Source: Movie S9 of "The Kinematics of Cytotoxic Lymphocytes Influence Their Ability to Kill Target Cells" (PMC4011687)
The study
The authors culture primary mouse skin keratinocytes with EGFP-expressing CD8+ T cells and film them for up to 30 h, to study how the T cells move, contact target cells and affect their survival. Targets are usually loaded with the ovalbumin peptide SIINFEKL.

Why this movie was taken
It is the red channel alone of a co-culture example (Movie S8); the brightfield and green (EGFP, T cell) channels are not shown. The medium contains red SR-FLIVO, a cell-permeable dye that fluoresces red when caspase-3 is activated, used as the sign of apoptosis. In the analysis, red spots are sorted by size: about 7 µm for T cells, about 15-17 µm for keratinocytes. Signal to noise in this channel is lower than in green. Single panel, apparently wide-field epifluorescence; scale bar 50 µm. No clock is printed; images were generally taken every 12-15 min, but this clip's exact interval, T cell source and peptide dose are not stated.

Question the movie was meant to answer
Which cells, judged by size, show red caspase-3 signal, and does this change over time?

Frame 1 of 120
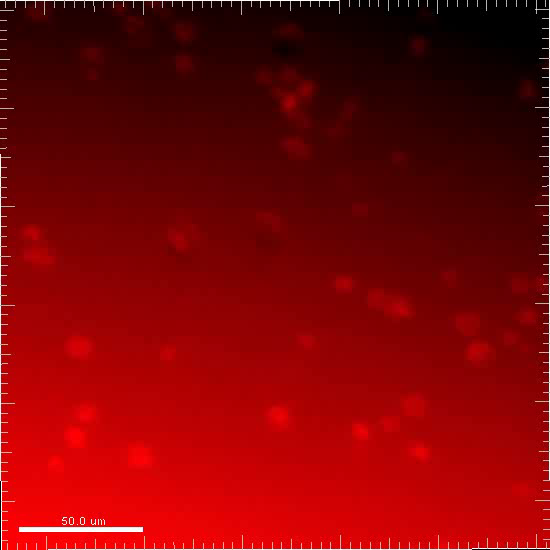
CD8+ T cells are sharing a dish with mouse skin keratinocytes, which usually carry SIINFEKL on MHC class I in these experiments, though this clip's dose is not stated. In such co-cultures, a T cell whose receptor recognises the peptide can release perforin and granzymes or engage Fas, driving caspase-3 activation in the target. T cells can also die themselves. SR-FLIVO reports both: from other work, such probes enter cells and bind active caspases covalently (PMC3399409). Cell size must therefore suggest which population is dying.

Caspase-positive bodies are already common, with about 40 discrete spots, most roughly 7-10 µm against the scale bar and none convincingly keratinocyte-sized. Early death probably lies mainly among T cells, and the companion culture of keratinocytes alone, which starts with only a few red bodies in a larger area, supports that.

Living cells are not wholly invisible. Four larger bodies, half bright and half dark, are EGFP+ T cells in the three-channel movie of this same field; two sit at a central keratinocyte colony that itself gives no SR-FLIVO signal. These live T cells span about 12-13 µm, so only shrunken T cells fit the 7 µm class, and size alone is an imperfect label. The small bright bodies lack EGFP, as leaky dead cells would.

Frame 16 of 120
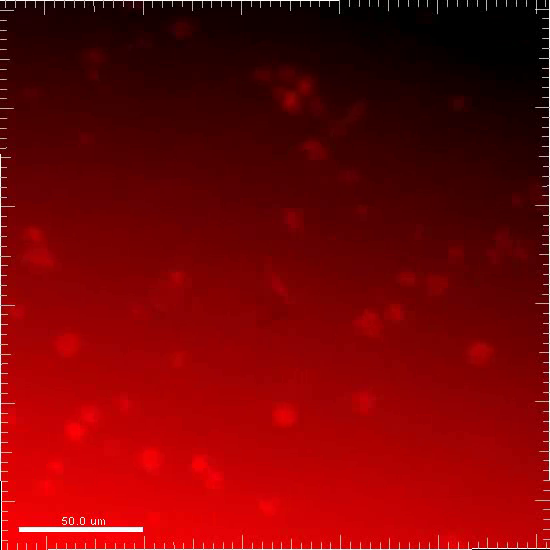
One living T cell dies beside the keratinocyte colony, while caspase-positive bodies around it are rearranged without a new size class appearing. The left of the two part-dark cells loses its half-bright, half-dark form between frames 12 and 13 and leaves only faint fragments. The three-channel movie of this field shows the same cell losing its EGFP and bright outline in that single step, as expected when the membrane fails. SR-FLIVO does not flare as it collapses, so sudden T-cell deaths can be nearly silent in this channel. The other T cell stays over the colony, changing shape, probably sampling keratinocytes.

Labelled bodies still measure about 7-11 µm and their number is roughly similar. The upper cluster and the left-hand pair barely move, which rules out lasting stage drift, while bodies in the lower right shift and regroup over tens of micrometres. One bright body in the lower centre travels about 20 µm away and returns. These movers are round and lack EGFP, so they are probably loosely attached dead cells pushed by medium or neighbours. Spots appearing in the lower centre while others leave the lower right could be relocated bodies and are not clear evidence of new caspase activation.

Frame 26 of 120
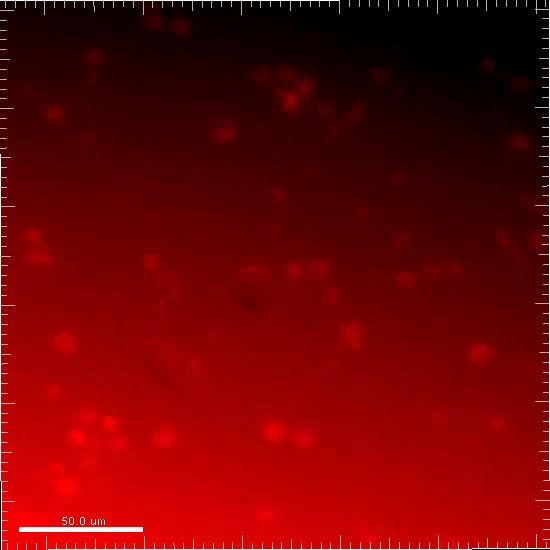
A living T cell is probing the central keratinocyte while caspase-positive bodies drift and gather. The faint part-dark body over the colony keeps changing shape and, in the three-channel movie, is a spread or stretched EGFP+ T cell. By frame 26 a second one stands to its lower left; if correctly linked, it covers nearly 60 µm in the last frame, or 4-5 µm/min at 12-15 min per frame.

The labelled bodies move far more slowly. Two small ones in the lower left travel side by side about 35-40 µm and join an existing pair, making a loose group of four. In the lower centre, two close steadily from about 33 to 12 µm apart, while one below the anchored upper cluster slides some 35 µm away. Net speeds are about 0.3 µm/min, and about two-thirds of the larger steps lean toward the same side of the field. Round dead cells rolling in a slow drift explain this better than keratinocyte carriage, since brightfield shows no keratinocyte under the lower-left bodies, although a very thin one could be missed.

Some spots appear near the edges, but arrivals cannot be separated from new caspase activation. No convincing 15-17 µm positive cell has emerged.

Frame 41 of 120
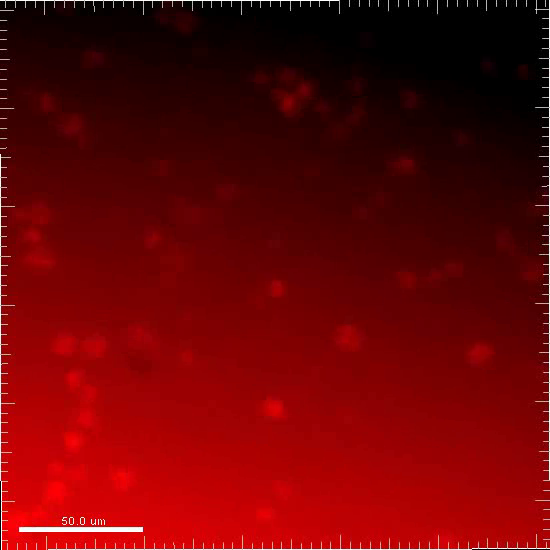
A second T cell dies at the keratinocyte colony, and again it does not light up. The part-dark body on the upper edge of the colony disappears between frames 39 and 40; in the three-channel movie it is an EGFP+ T cell that loses EGFP and its bright outline in one step, leaving flattened, faintly labelled remains on the colony. A second EGFP+ T cell has stopped its fast crawling and stays at the colony's lower left from about frame 28.

That living T cell is the faint body that a 9-µm caspase-positive body touches and passes while covering about 35 µm in the last five frames, before stopping beside an anchored one. The two partners of the lower-left group move on side by side about 23 µm, mostly by frame 31, then stall, leaving a chain. Another body crosses about 48 µm at the right. Bursts reach roughly 0.6-0.7 µm/min at 12-15 min per frame. The movers are round and lack EGFP, and their larger steps still lean mostly to one side, so passive drift of dead cells, with snagging, fits better than crawling. The lower-centre pair has separated.

New spots at the left edge could be arrivals. No convincing 15-17 µm positive cell appears.

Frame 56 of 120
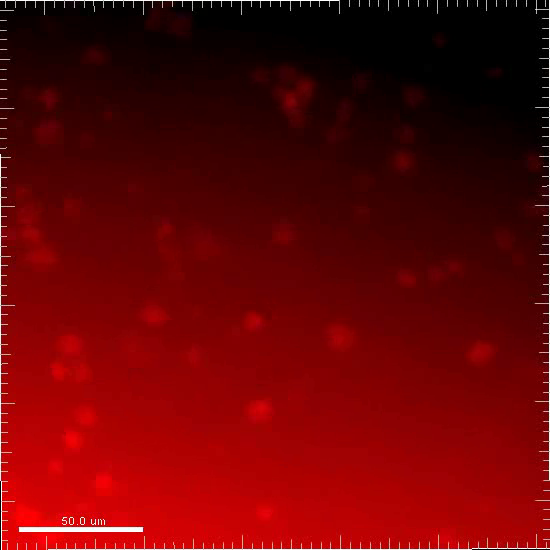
A third T cell dies at the edge of the colony while caspase-positive bodies keep drifting past. The faint, part-dark body about 15 µm across at lower left is an EGFP+ T cell in the three-channel movie, not a keratinocyte. It sits nearly still until frame 53, then loses its dark part, its EGFP and its bright outline between frames 53 and 54, leaving a faint granular ghost about 12 µm across. Such an abrupt loss of a cytosolic protein points to membrane failure. Its SR-FLIVO signal stays close to background through frame 56, so caspase-3 activity was low, brief or lost with the cytosol, and the red channel alone would miss this death.

One of two neighbouring labelled bodies leaves its partner, moves about 25 µm and by frame 49 settles against that T cell before it dies. It was already positive and lacks EGFP, so it is probably a corpse that lodged there, not an attacker or a fresh victim.

Another small body, if I have linked it correctly, enters from the right and takes a curved path of about 120 µm to mid-field, slowing from roughly 1 µm/min to nearly a halt at 12-15 min per frame. It is round and EGFP-negative, so drift is likelier than crawling, with the stationary trio on its route held by adhesion.

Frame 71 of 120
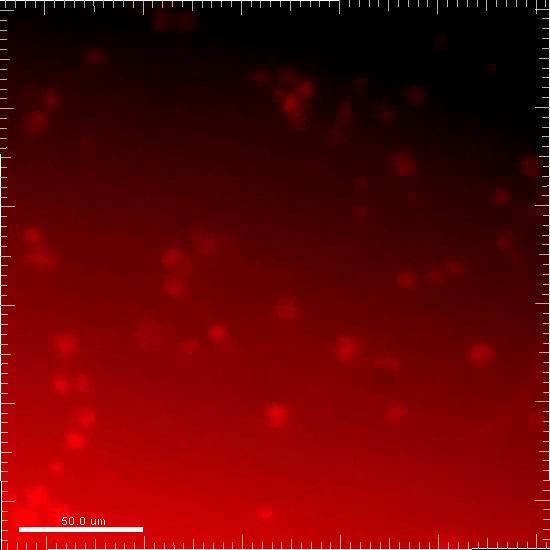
A new living T cell arrives and stays at the margin of the central keratinocyte. The faint, part-dark body that settles beside a labelled one by frame 61 carries EGFP in the three-channel movie. It enters from the right at frame 59, covers about 35 µm in one frame (2-3 µm/min at 12-15 min per frame), then stops, rounds and changes side by frame 71 without leaving. Fast crawling followed by arrest is what a T cell does when it finds something to hold, probably peptide on the keratinocyte, although this channel cannot show recognition. Its labelled neighbour was positive beforehand, so this contact did not cause that signal.

Caspase-positive bodies still move and pause, with no larger size class. One 9-µm body in mid-field shifts about 14 µm, backs up about 10, then advances some 25 µm. At lower left another stays nearly still until frame 66, then covers about 20 µm by frame 69. A faint small one, if linked correctly, enters from the right at up to about 1 µm/min, so part of the new signal is arrival. All are round and EGFP-negative, so stop-start drift of loosely attached dead cells is the simplest reading. The keratinocyte colony still shows no keratinocyte-sized caspase signal.

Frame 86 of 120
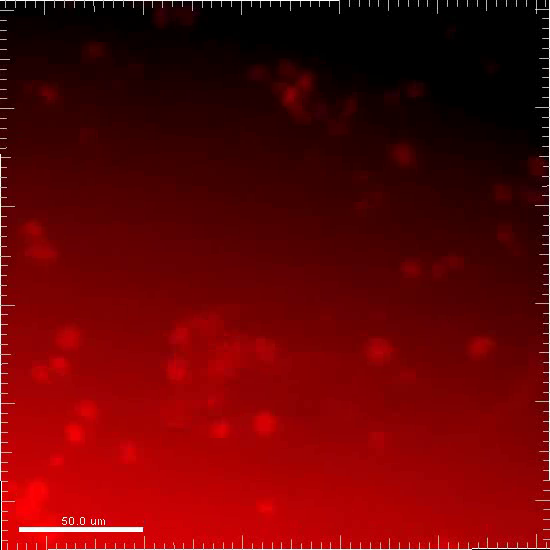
A keratinocyte detaches, rounds up and begins to gain caspase signal. Left of mid-field, at least five labelled bodies stuck round the colony creep until frame 81, then shift downward about 30-40 µm by frame 83, roughly keeping their arrangement while cells elsewhere hold position. Brightfield of the same field shows why: the upper keratinocyte lets go and gathers into a bright, rounded cell about 20 µm across inside the ring, dragging the attached corpses with it.

That rounded cell is the dark crescent visible at frames 82-85. SR-FLIVO there is at background through frame 81, appears by frame 83 and is nearly twice as strong by frame 86, when the dark crescent and the bright outline have gone. Rounding, loss of refractility and new caspase signal in a keratinocyte-sized cell make it a probable apoptotic keratinocyte, although the small corpses around it blur its edge.

The killer is not shown. The only living T cell nearby is still at the far margin of the neighbouring keratinocyte, about 75 µm away. Earlier T cells died on this colony, so delayed killing, Fas or soluble factors are possible, as is spontaneous death.

Another small body, if linked correctly, moves about 110 µm leftward past a nearly stationary neighbour, fitting drift.

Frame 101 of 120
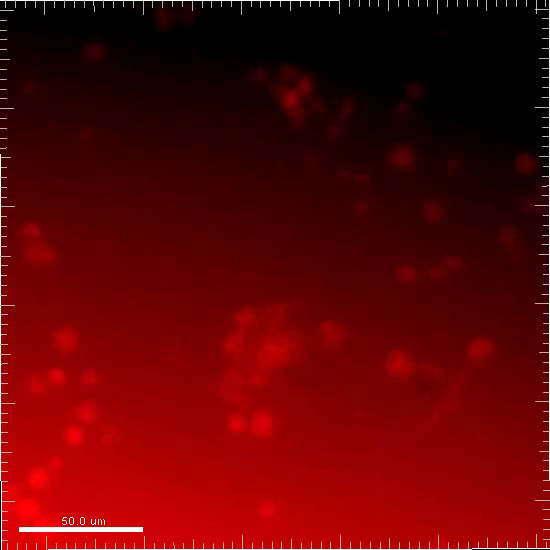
The rounded keratinocyte becomes clearly caspase-positive, and its neighbour starts to retract. The mottled signal inside the group gathers by about frame 93 into a soft patch roughly 18 by 15 µm, which travels with its neighbours. Its SR-FLIVO excess rises about 1.8-fold from frame 86 to 101 while an anchored body hardly changes, so the rise is not simply a display or focus change. It sits where the keratinocyte rounded and then lost its bright outline, so it is probably that cell dying by apoptosis; overlapping small corpses add to its edges.

Labelled bodies on opposite sides of the group shift together about 16 µm by frame 89, then creep to a total near 27 µm by frame 101, up and toward the neighbouring keratinocyte. In brightfield that neighbour narrows and shortens over the same frames, so it is probably pulling the group. The bright body below holds its place.

The living EGFP+ T cell remains at the neighbour's far margin and has rounded up by about frame 96. It is attached to a retracting cell, but cause and effect cannot be separated.

Elsewhere, a small body at the right stays put until about frame 93, then moves some 28 µm leftward. An upper-left one nearly vanishes by frame 99; detachment, lysis or defocus could explain it.

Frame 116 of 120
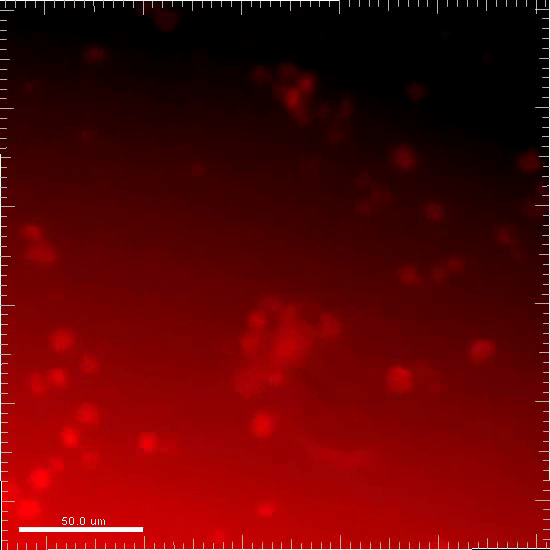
The last living T cell in view dies at the keratinocyte margin. The faint part-dark body beside the labelled one right of the group, EGFP+ in the three-channel movie, loses its EGFP and outline between frames 109 and 110 and leaves small, faintly labelled fragments. It had been there since about frame 60, or some 10-12 h at 12-15 min per frame. Long attachments are known in this system: in related work, perforin-competent T cells that killed altered keratinocytes stayed attached about 13 h (PMC5814191), and T-cell loss often accompanies target loss after prolonged attachment (PMC5520949).

The keratinocyte it touched contracts into a compact lobe but shows no strong SR-FLIVO signal, so whether it is dying is open. The group's left members and soft patch creep about 5-6 µm toward it, so the group compacts. The 15-18 µm patch persists without clear further brightening, as expected once active caspase is saturated with dye or the cell is dead.

Below the group, two small bodies stay together until about frame 109; one then travels some 37 µm leftward by frame 116, with fainter fragments trailing the same way, which suggests drift.

A faint arc 25-30 µm long sweeps roughly 40 µm by frame 106, then nearly stops. Brightfield shows a thin granular strip with no obvious cell body, perhaps shed keratinocyte material.

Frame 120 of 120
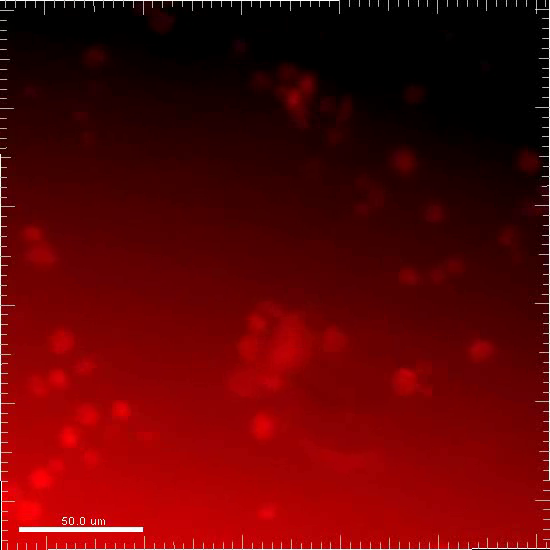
The culture ends with small dead cells still drifting and one keratinocyte-sized caspase signal persisting. At lower left, the travelling body jumps about 15 µm in one frame, steps back a few micrometres, then advances about 7 µm and stops near the anchored chain. At upper left, a faint one, if linked correctly, covers some 50 µm in four frames to reach a stationary body. Both reach about 1 µm/min or more at 12-15 min frames and head the same way, while neighbours hold still. In the three-channel movie both are round and no EGFP+ cell remains in view, so they are probably corpses or fragments moved by the medium, not crawling T cells.

In the linked group, the right-hand body slips about 5 µm downward and the left side no longer closes in, so the tightening I described has not continued. The soft 15-18 µm patch persists without further brightening, where the keratinocyte rounded up earlier. The neighbouring keratinocyte stays contracted but weakly labelled.

By number and size, the caspase signal therefore still lies mainly in T-cell-sized bodies. The patch is probably one apoptotic keratinocyte, but no T cell was seen attached to it when it rounded, so killing by a particular T cell is not shown.

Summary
In this co-culture, CD8+ T cells can kill peptide-bearing keratinocytes through perforin and granzymes or Fas, and T cells can also die themselves. SR-FLIVO is retained where caspases are active. At 12-15 min per frame, 120 frames would span about 24-30 h, but the interval is unconfirmed.

Labelled bodies of about 7-11 µm were present at frame 1 and dominated throughout, some anchored, others drifting at up to about 1 µm/min. The faint part-dark bodies were living EGFP+ T cells, as the three-channel movie of the same field shows. Four of them died or collapsed in a single frame step each, at frames 12-13, 39-40, 53-54 and 109-110, at the central keratinocyte colony and without a bright SR-FLIVO flare. At frames 81-83 one keratinocyte detached and rounded up, pulling a ring of attached bodies 30-40 µm. By frame 86 it had lost its bright outline, and its SR-FLIVO signal rose from background at frame 81 to a lasting 15-18 µm patch.

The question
Caspase-3 signal lies mainly in T-cell-sized bodies from frame 1 to frame 120. Their number rises only modestly, mostly by frame 26-28, and arrivals contribute. The one clear new event is keratinocyte-sized: absent through frame 81, visible by frame 83, about 1.8 times stronger at frame 101 than at frame 86, then nearly steady. It is probably one apoptotic keratinocyte. Two limits remain. Sizing is imperfect, because living T cells span 12-13 µm and their remains can too. The small bright bodies lack EGFP, so calling them dead T cells is an inference, supported by how few appear in the keratinocyte-only movie. No T cell was seen on the keratinocyte when it rounded.

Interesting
First, the T-cell deaths that can be timed left dim remains, so this channel undercounts them. Either caspase-3 activity was low or brief, or labelled cytosol leaked out with the EGFP. The loss of EGFP is sure; the cause is a guess. A membrane-integrity dye with a caspase reporter at one-minute intervals would separate these.

Second, one T cell stayed at a keratinocyte margin from frame 60 to 109 (roughly 10-12 h) and died there, while that keratinocyte contracted with little SR-FLIVO and its neighbour became positive. Delayed killing by earlier T cells, Fas, soluble factors or spontaneous death could explain the neighbour. No-peptide, perforin-deficient and TNF-blocked cultures would test this.

Third, labelled bodies travel far but are round and EGFP-negative, and their larger steps lean to one side for much of the movie, while living T cells cover 35-60 µm in one frame. Slow drift of dead cells is therefore likelier than crawling. Inert beads of the same size in the dish would settle it.

